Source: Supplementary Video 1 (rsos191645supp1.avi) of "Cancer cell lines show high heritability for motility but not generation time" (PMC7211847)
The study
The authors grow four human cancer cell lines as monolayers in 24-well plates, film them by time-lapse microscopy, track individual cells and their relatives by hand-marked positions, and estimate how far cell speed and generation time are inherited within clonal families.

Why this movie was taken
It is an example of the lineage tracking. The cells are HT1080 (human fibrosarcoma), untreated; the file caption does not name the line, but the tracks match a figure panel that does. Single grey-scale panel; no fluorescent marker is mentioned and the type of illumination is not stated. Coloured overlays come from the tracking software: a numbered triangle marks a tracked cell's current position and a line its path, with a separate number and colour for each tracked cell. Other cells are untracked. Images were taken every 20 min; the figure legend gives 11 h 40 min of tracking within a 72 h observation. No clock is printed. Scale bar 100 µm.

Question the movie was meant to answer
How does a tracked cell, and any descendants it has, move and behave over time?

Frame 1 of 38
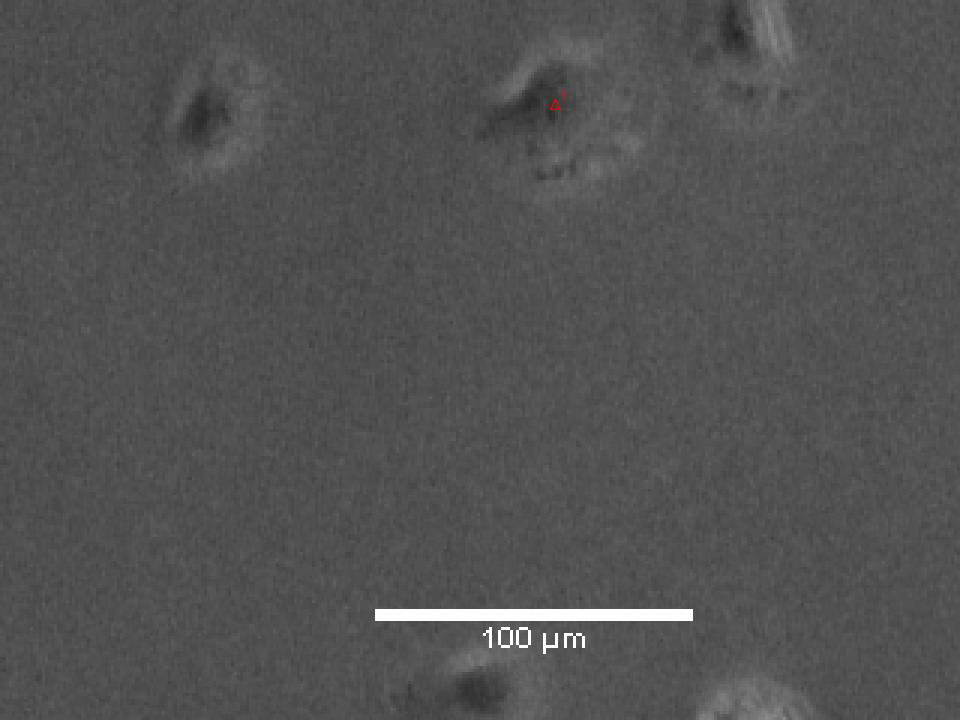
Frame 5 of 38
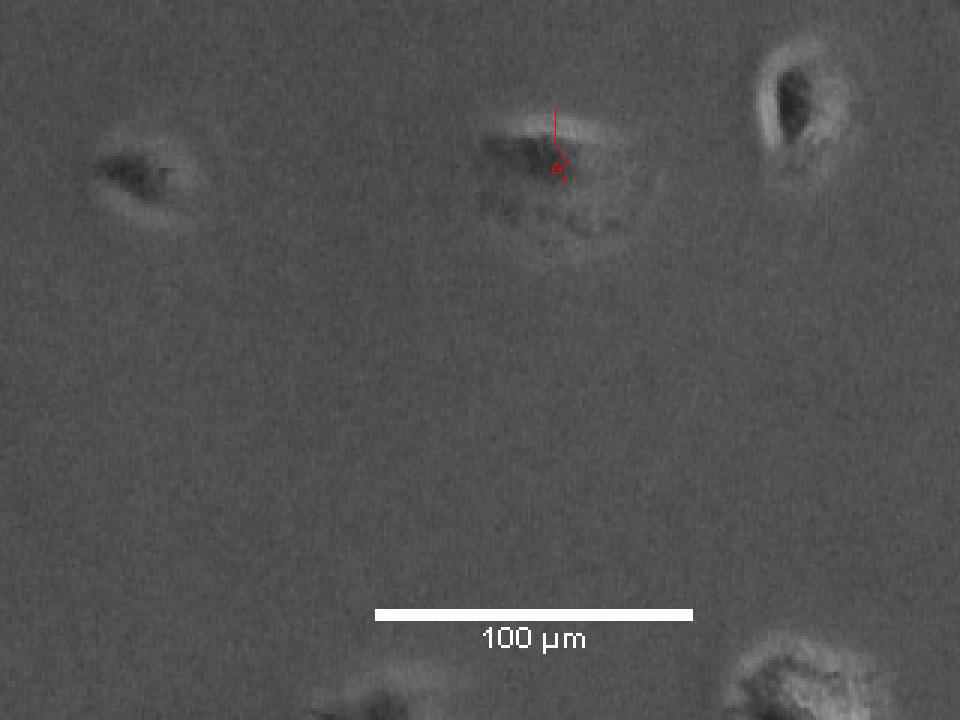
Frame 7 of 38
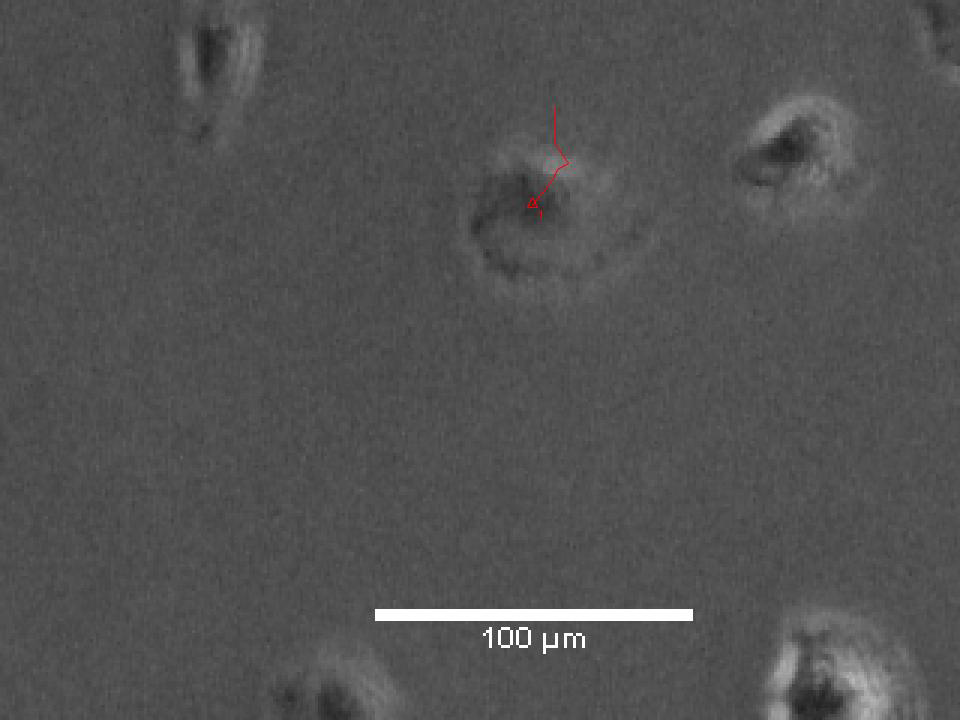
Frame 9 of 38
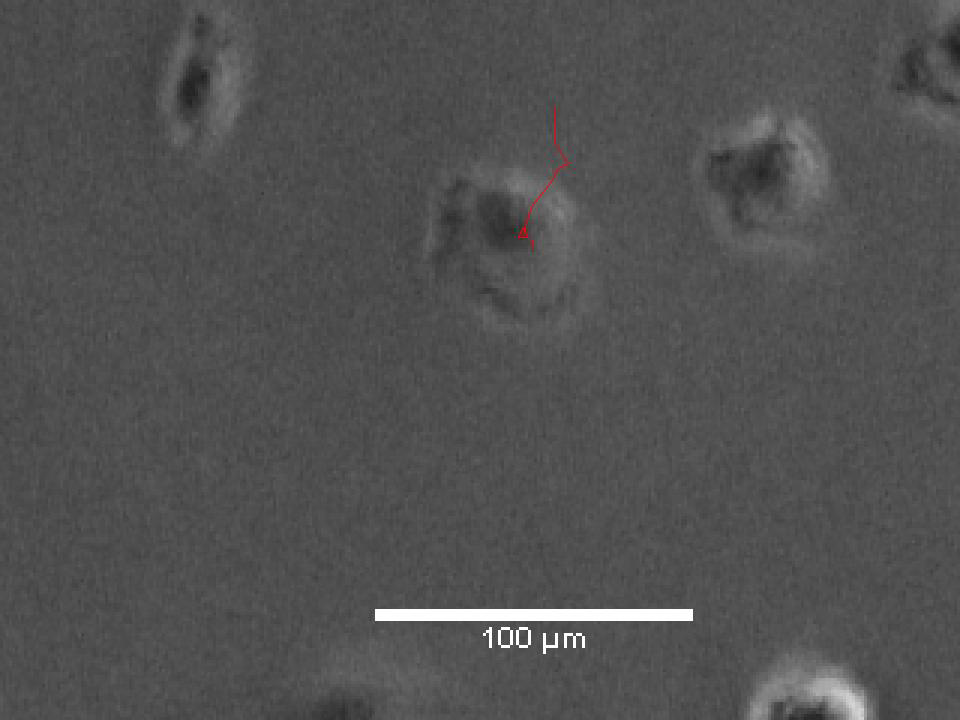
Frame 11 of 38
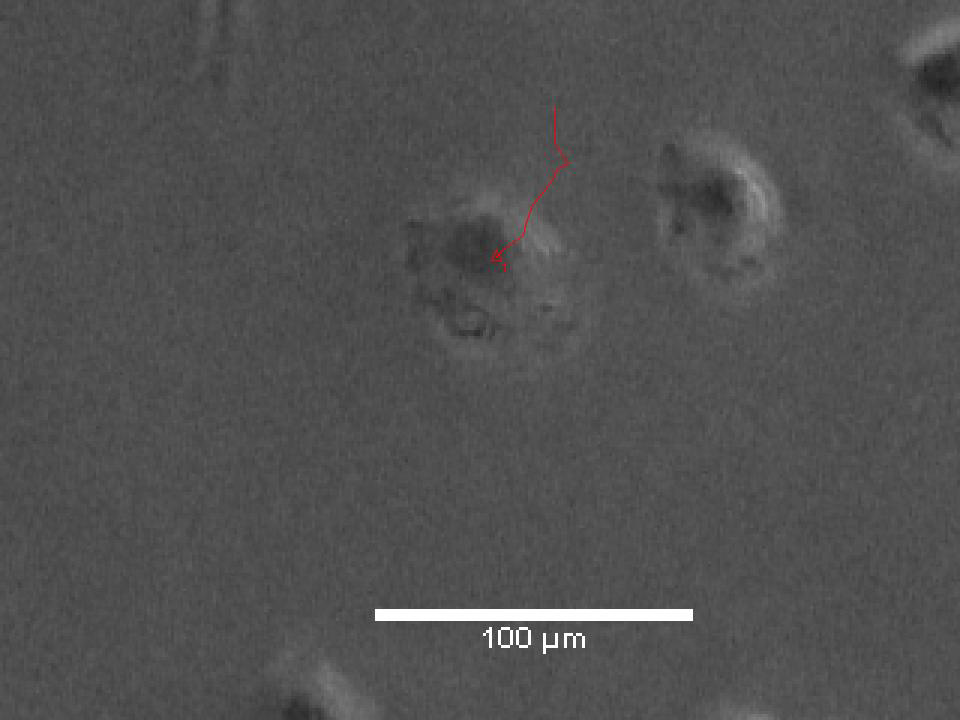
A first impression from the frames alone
An untracked cell shuttles back and forth along nearly one line, at roughly 80-100 min per cycle, for hours before it rounds. Seen: the cell's body alternates between two ends of a nearly fixed axis instead of wandering. It is near one extreme at about frames 2-3, 7, 10-11 and 15-16, and near the other at about frames 4-5, 8, 13-14 and (weakly) 18. Excursions are up to about 30-40 µm, with much less sideways movement. Cell 1 crawls steadily over the same interval without this rhythm, so stage movement cannot produce it. The notes recorded single reversals but not their repetition. Inference: polarity may be switching repeatedly between two opposed fronts, as in a Rac/Rho relaxation oscillator, or the cell may be retracing its own matrix or adhesion track. Other work reports oscillatory migration in confined or cytoskeletally perturbed cells; here the cell is untreated and on open plastic. It matters for the study because a shuttling cell has high step speed but almost no net displacement, so speed alone would hide a separate, possibly heritable, trait. Caveats: there are only 3-4 cycles, sampling is 4-5 images per cycle, and the cell briefly leaves the field near frames 10-12, so identity there is assumed.

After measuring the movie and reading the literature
One cell shuttles locally; no rhythm shown
One untracked cancer cell (1 of 4 cells measured) moves quickly up and down roughly one line for a little over six hours and ends about 11 µm from where it began, but its reversals are not shown to be regular, nor more frequent than an aimless walk would give.

What failed comes first. The claimed rhythm of 80-100 minutes is not shown. A 92-minute sine fits best but explains only 30-44% of the variance, and series without any clock do as well once all periods are searched (p=0.22-0.69). Looking only at the claimed band gives p=0.005-0.147, but the band came from the same data. Intervals between turning points run from 2 to 8 frames and are no more regular than chance. The test is sure to see only a clean rhythm: it catches 99% of simulated shuttlers at low noise but 29-64% at higher noise, so a noisy oscillator remains possible. Nor does the cell reverse more often than an uncorrelated walk would: 9 of 14 axial reversals (p=0.21), and 7 of 14 sharp turns (p=0.15), or 5 of 14 by body mass.

What is seen is one cell, 1 of 4 measured in one movie. It runs up and down a loosely kept line for a little over six hours (frames 1-20), in legs of 23-47 µm, at about 50 µm/h, and ends 11 µm from its start after 268 µm of measured path. Its steps are aligned (p=0.001), in the second half only weakly (p=0.067). The other three cells are persistent, with 0 of 18, 1 of 13 and 2 of 9 sharp turns. The contrast is real in this sample (7 of 14 against 3 of 40, p=0.0015), though turns within a cell are not independent and this cell was picked by eye. Neighbours do not share its steps, so the stage did not move it. The body is out of view in frames 10-11, where identity is assumed.

The best reading is a fast cell of very low persistence that flips irregularly along a loose axis. Retracing a deposited track, a Rac/Rho oscillator and contacts beyond the crop edge are untested. Against the first, legs shorten here, whereas they grow in the reference case (PMC8257581).

The source paper does not report this: I read its text, Figure 1 and the whole review history. It measures curvilinear speed and generation time. The first reader's practical point holds: such a cell scores as fast while going nowhere. Whether that trait is inherited is untested. Oscillating or random migration beside persistent cells is known (PMC8257581, PMC5436877, PMC10014943). What is left as new is a single HT1080 example.

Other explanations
1. Footprint self-trapping, about 0.13. FOR: known in other lines, with reversal at the edge of the visited region (PMC8257581). AGAINST: there period and amplitude grow; here legs go from 45-47 to 23-37 µm. Untested: no matrix was imaged.
2. Rac/Rho relaxation oscillator, about 0.12. FOR: best period 92 min; a noisy oscillator would often be missed here. AGAINST: p=0.22-0.69 over all periods, irregular intervals. Untested: no biosensor.
3. Guidance by a stripe, or contacts with cells above the crop edge, about 0.12. FOR: the path repeatedly reaches the edge; other cells enter from the top. AGAINST: no stripe in the frame 1-20 median; the axis turns 35-45°. The wider field was not available.
4. Different cells before and after frames 10-11, about 0.05. FOR: body out of view. AGAINST: same x, size and look on return; reversals in both halves (4 of 7 and 5 of 7).
5. Stage motion or splicing, about 0.02. AGAINST: neighbours do not share the steps.

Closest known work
Nearest opened: PMC8257581. Isolated MDCK and Caco2 cells oscillate on 1D fibronectin lines, and 2D trajectories are limited by the cells' own footprint. Same: repeated reversals without progress in single cells. Differs: cell types, patterned tracks, growing regular period, many cells.
PMC5436877 (opened): melanoma cells on post arrays are persistent, random or oscillatory. Same: several migration classes in one cancer line. Differs: topographic guidance.
PMC10014943 (opened): model of CHO-K1 cells with oscillatory direction changes; says oscillations in cell tracks are frequently detected on 2D surfaces. Differs: cell type, no fixed axis.
Not opened, seen in search only: PMC7380942 (Rac/Rho waves) and PMC6841739 (heterogeneous cancer cell migration). From memory, not found: zyxin-depleted HT1080 cells oscillating in 3D matrix; a lead only.
Left as new: one untreated HT1080 cell with axial, irregular reversals on culture plastic.

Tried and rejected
- Stage motion: not shared by neighbours. Splices: even frame differences, 4.6-6.4 grey levels. Stripe: none in the median image.
- Rhythm: tested with four treatments of frames 10-11, three nulls and a positive control, then with noisier and jittered controls, which showed limited power.
- Excess reversal: not above an uncorrelated walk.
- Core against body mass: anisotropy agrees (0.90, 0.92), but mass gives fewer sharp turns (5 against 7 of 14); both are clipped at the top edge.
- Background correlation (0.02-0.07) was too weak to measure drift; cell 1's path is read from its lowest red pixels and is approximate.
- Could not be run: wider field, other movies, the authors' deposited positions, biosensor or matrix imaging.

